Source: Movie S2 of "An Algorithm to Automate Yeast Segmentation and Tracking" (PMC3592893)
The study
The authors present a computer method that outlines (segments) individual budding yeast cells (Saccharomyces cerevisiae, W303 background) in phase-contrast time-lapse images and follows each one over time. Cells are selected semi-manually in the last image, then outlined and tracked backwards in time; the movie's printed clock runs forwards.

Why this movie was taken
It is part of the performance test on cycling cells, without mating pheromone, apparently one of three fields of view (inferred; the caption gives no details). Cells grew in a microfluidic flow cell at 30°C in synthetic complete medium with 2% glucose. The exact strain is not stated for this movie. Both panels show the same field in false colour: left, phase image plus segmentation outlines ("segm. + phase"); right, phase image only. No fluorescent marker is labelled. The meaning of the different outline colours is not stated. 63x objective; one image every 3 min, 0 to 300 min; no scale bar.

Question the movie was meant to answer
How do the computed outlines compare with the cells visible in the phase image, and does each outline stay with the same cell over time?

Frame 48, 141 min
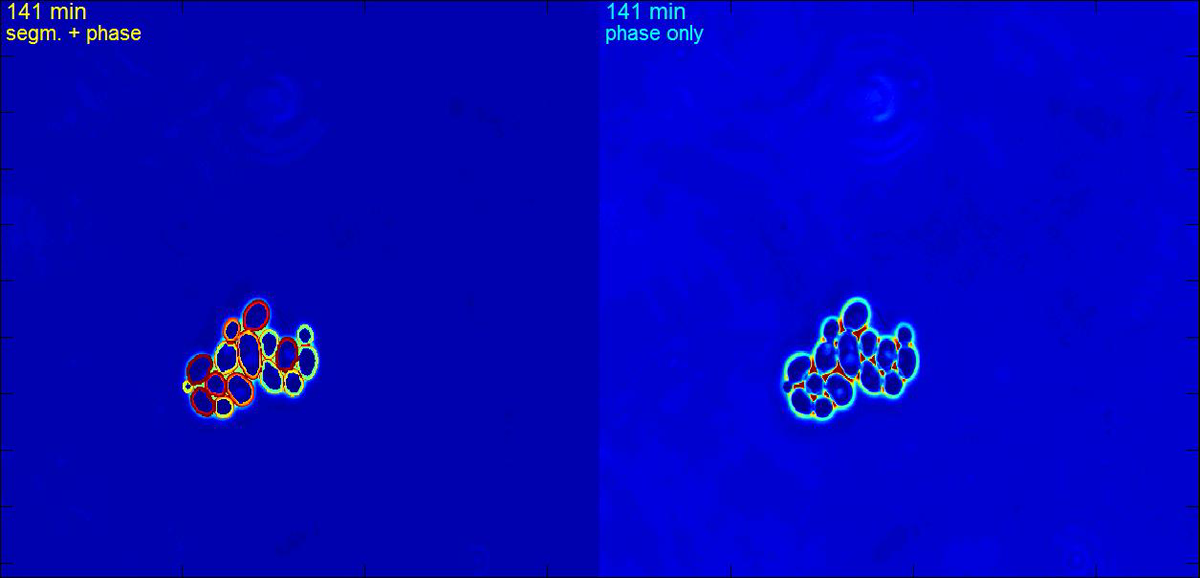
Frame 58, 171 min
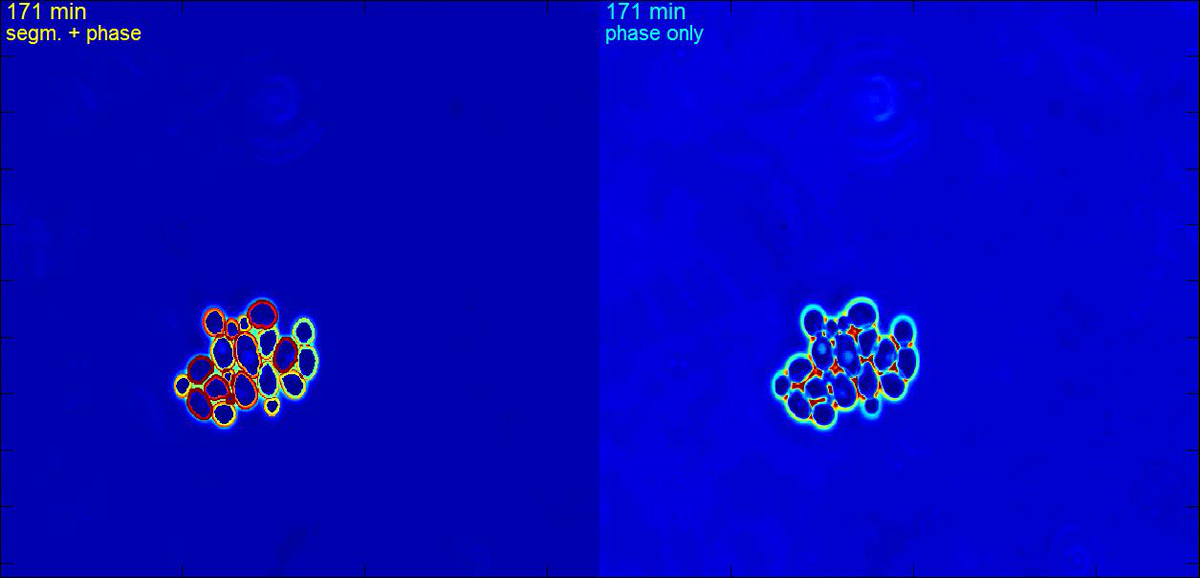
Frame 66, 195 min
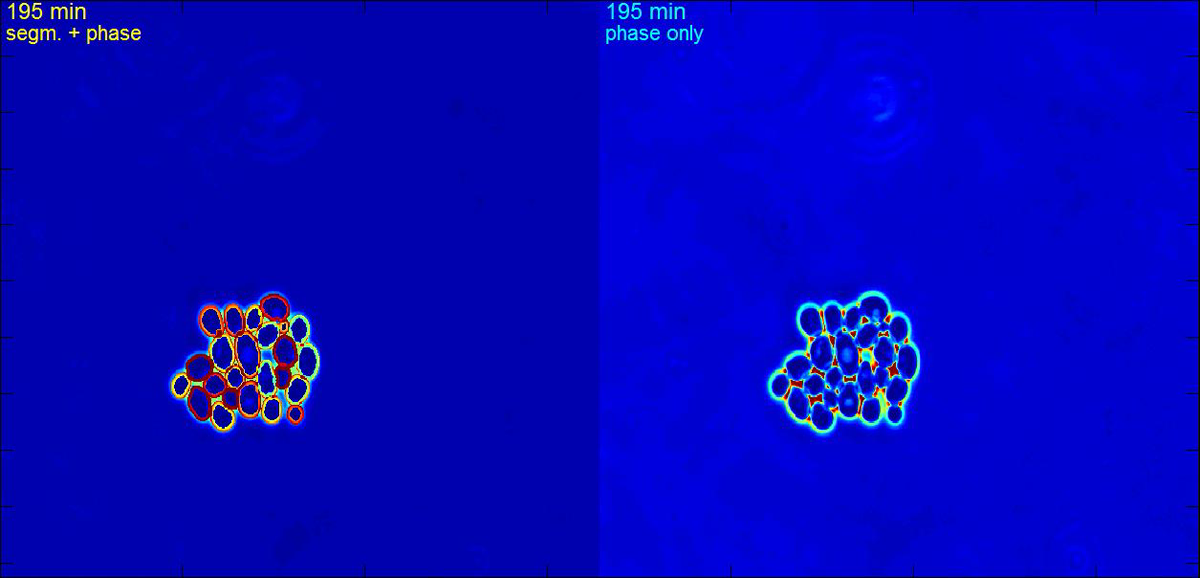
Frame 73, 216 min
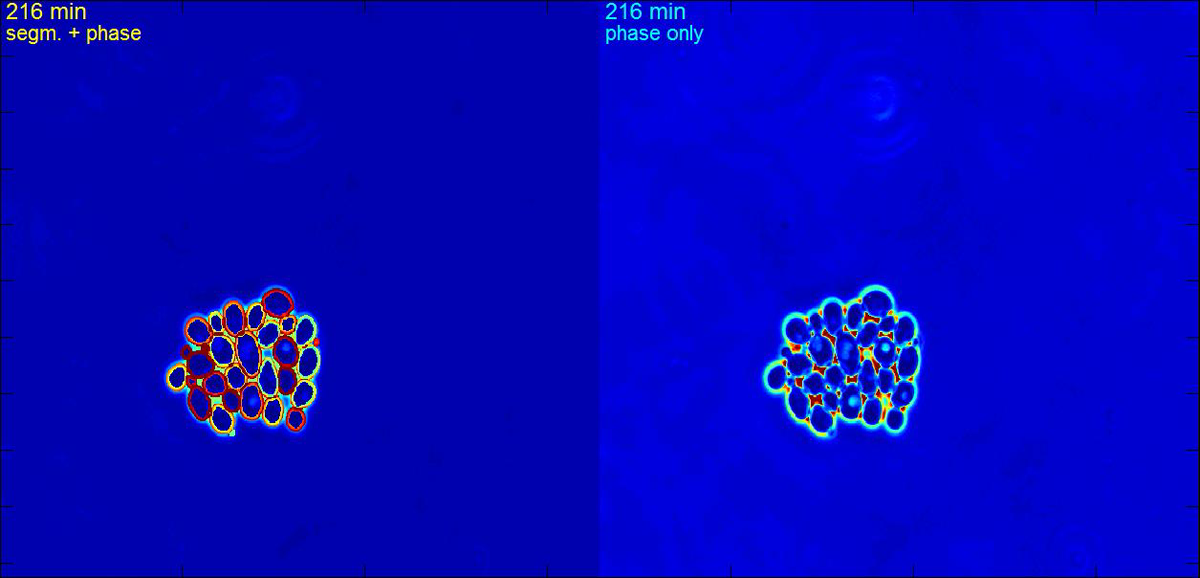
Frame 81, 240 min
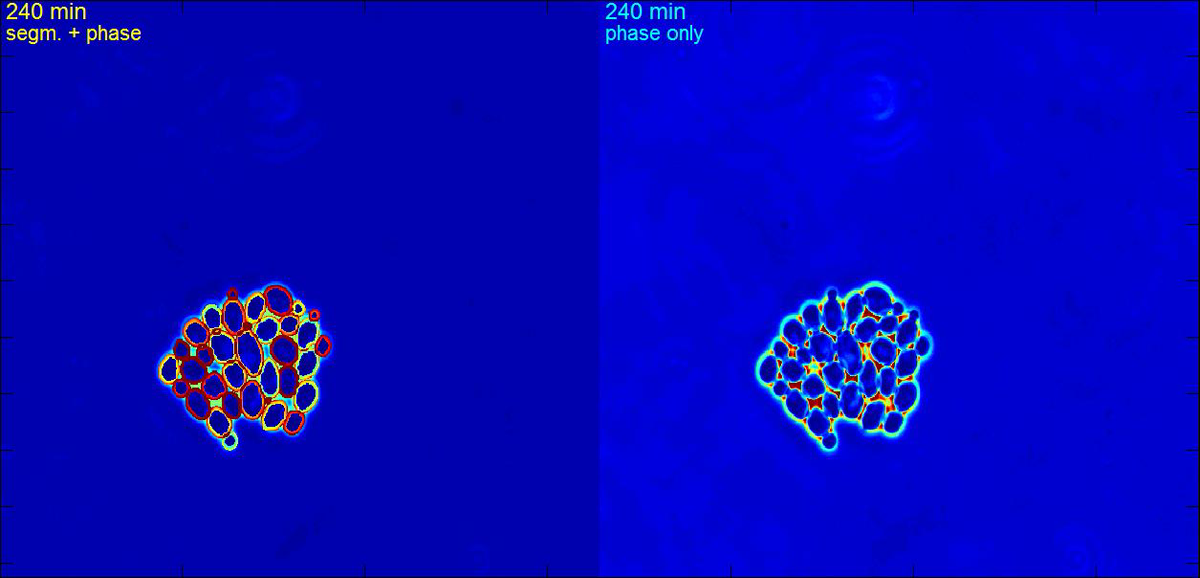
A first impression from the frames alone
A first-time daughter seems to bud about 65-70 minutes after its own emergence, before its likely mother buds again. Seen: this cell starts as a speck at 153-159 min, can be followed without a break, and carries a body at its free outer pole by about 222-225 min that becomes a sphere on a visible neck. No other cell lies at that pole, so parentage is clear. Known: a new daughter usually needs extra G1 growth and buds later than its mother. Here the whole interval is about as long as the roughly 70 min between bud emergence and separation in the first-wave pairs, leaving almost no visible G1. Inference: the central cell is the likeliest mother, and the next bud that could be its own is outlined at its upper pole only at about 240 min, so the usual mother-first order may be reversed. The bud may have been born large enough to skip size control, or a central-cell bud may be hidden.

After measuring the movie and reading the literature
A large daughter buds early, perhaps before its mother
One large young yeast cell made its first bud about 66 to 88 minutes after it appeared, depending on how it is timed, and probably a few minutes before its likely mother budded again, although mothers usually came first in the other pairs I could assign.

A new yeast daughter usually waits longer than its mother before budding, because it is born smaller. The reader proposed that one daughter hardly waited and budded before its mother. Two needed tests cannot be run: phase images do not show when the cells divided, so "no G1" is untested, and the mother's bud site is partly covered.

What is seen is one continuous cell. Its outline colour is constant and an independent track is unbroken. It is a speck at 153-159 min in a crevice and its free pole is pointed at 225 min, with a clear neck soon after. The visible interval is 66-72 min. Size marks give 75-78 min in the phase panel and 81-88 min from the outlines, because crevice buds are seen late and free-edge buds are outlined late.

The order depends on the measure. From the outlines, the daughter's bud and the next bud of the likely mother tie at 251 min. I first concluded that they budded together. Measuring the phase panel contradicted this: the daughter's bud was ahead by about 11-15 min when small and 3-7 min later. The reader's suggested order is therefore plausible, but a hidden early bud on the mother is not excluded.

The interval is not unusual. Among 34 other accepted daughters in three movies, the median was 90 min and 12 were shorter than this cell's 85 min by the same measure; 9 of 29 in a stricter set. The order would be less common: in 13 assigned pairs from Movies S1 and S3 the mother came first in 12. Three pairs chosen for short intervals looked daughter-first by about 3 to 24 min, but two have uncertain mothers.

The cell was large, above 31 of 34 others at age 50 min. Early Start in a large daughter is the expected reading, yet size did not predict interval across the sample, so this cause is inferred. The strain is unstated; both listed strains carry extra MET3-driven CLN2 and one lacks CLN3, which could shorten daughter delay.

The paper's text, Figures 1 and 3-6 and supplement do not report it. Variable, size-dependent daughter delay, weaker in cln3 cells, is established (PMC2756959), and quoted cln3 cycle times are similar (PMC4016136). What remains is a single example of a known kind of variability.

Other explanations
1. Timing bias from visibility: D and bud 13 arose in crevices and are seen late, while D's bud arose on the free edge and is seen early in phase but outlined late. It changes the interval from 66-72 to 75-88 min and the order from an 11-15 min lead to a tie. Contributes almost certainly; about 40% that it explains the whole order reversal. 2. Genotype: both listed strains carry extra MET3pr-CLN2 and one lacks CLN3. cln3 loss weakens mother-daughter asymmetry and CLN2 expression forces early budding. Strain and methionine are not stated for this movie; untestable; about 30% as a contributor. 3. Wrong mother (cell 22, 17 or 7): about 10%; 17 is too young, and 22 and 7 made other buds at conflicting times. 4. The early speck and the budding cell differ: under 3%. 5. The daughter skipped size control: no evidence; under 5%.

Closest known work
PMC2756959 (Di Talia et al. 2009; passages opened) is nearest: mother and daughter G1 timing in single cells, daughters delayed by size control and Ace2/Ash1 acting on CLN3, with size-independent noise; the delay is reduced in cln3 cells, and it cites Laabs et al. for equal G1 in individual pairs. Same: variable daughter delay, short for large cells. Differs: Whi5 and cytokinesis markers. PMC4016136 (passages opened): cites daughter 94 min and mother 71 min cycles for cln3 cells and forced CLN2 budding; a model. Left as new: one phase-only example of an apparent daughter-first pair, which is an instance of known variability. PMC4429581 and PMC5675860 were seen only as search openings.

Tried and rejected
My first conclusion that mother and daughter budded together rested on outline area; the phase-panel area measurement went against it, so it is withdrawn. The phase measurement itself uses the outlines as seeds and has no value for bud 13 between 237 and 246 min. Size versus interval was tested and found nothing. Automatic parentage fails in crowded interiors: in S2 it gave no complete daughter-mother pair, and flagged or very long intervals were dropped. Its 50-min minimum age and 45-min exclusion would hide very short intervals, and the outline marks it uses delay free-edge buds, so the 12 of 13 may overstate mother-first order. Five doubtful assignments were removed in the strict set (four from S1 by eye or weak data: 21->7, 23->216, 127->136, 43->53; and 75->69). G1 length was not measured.

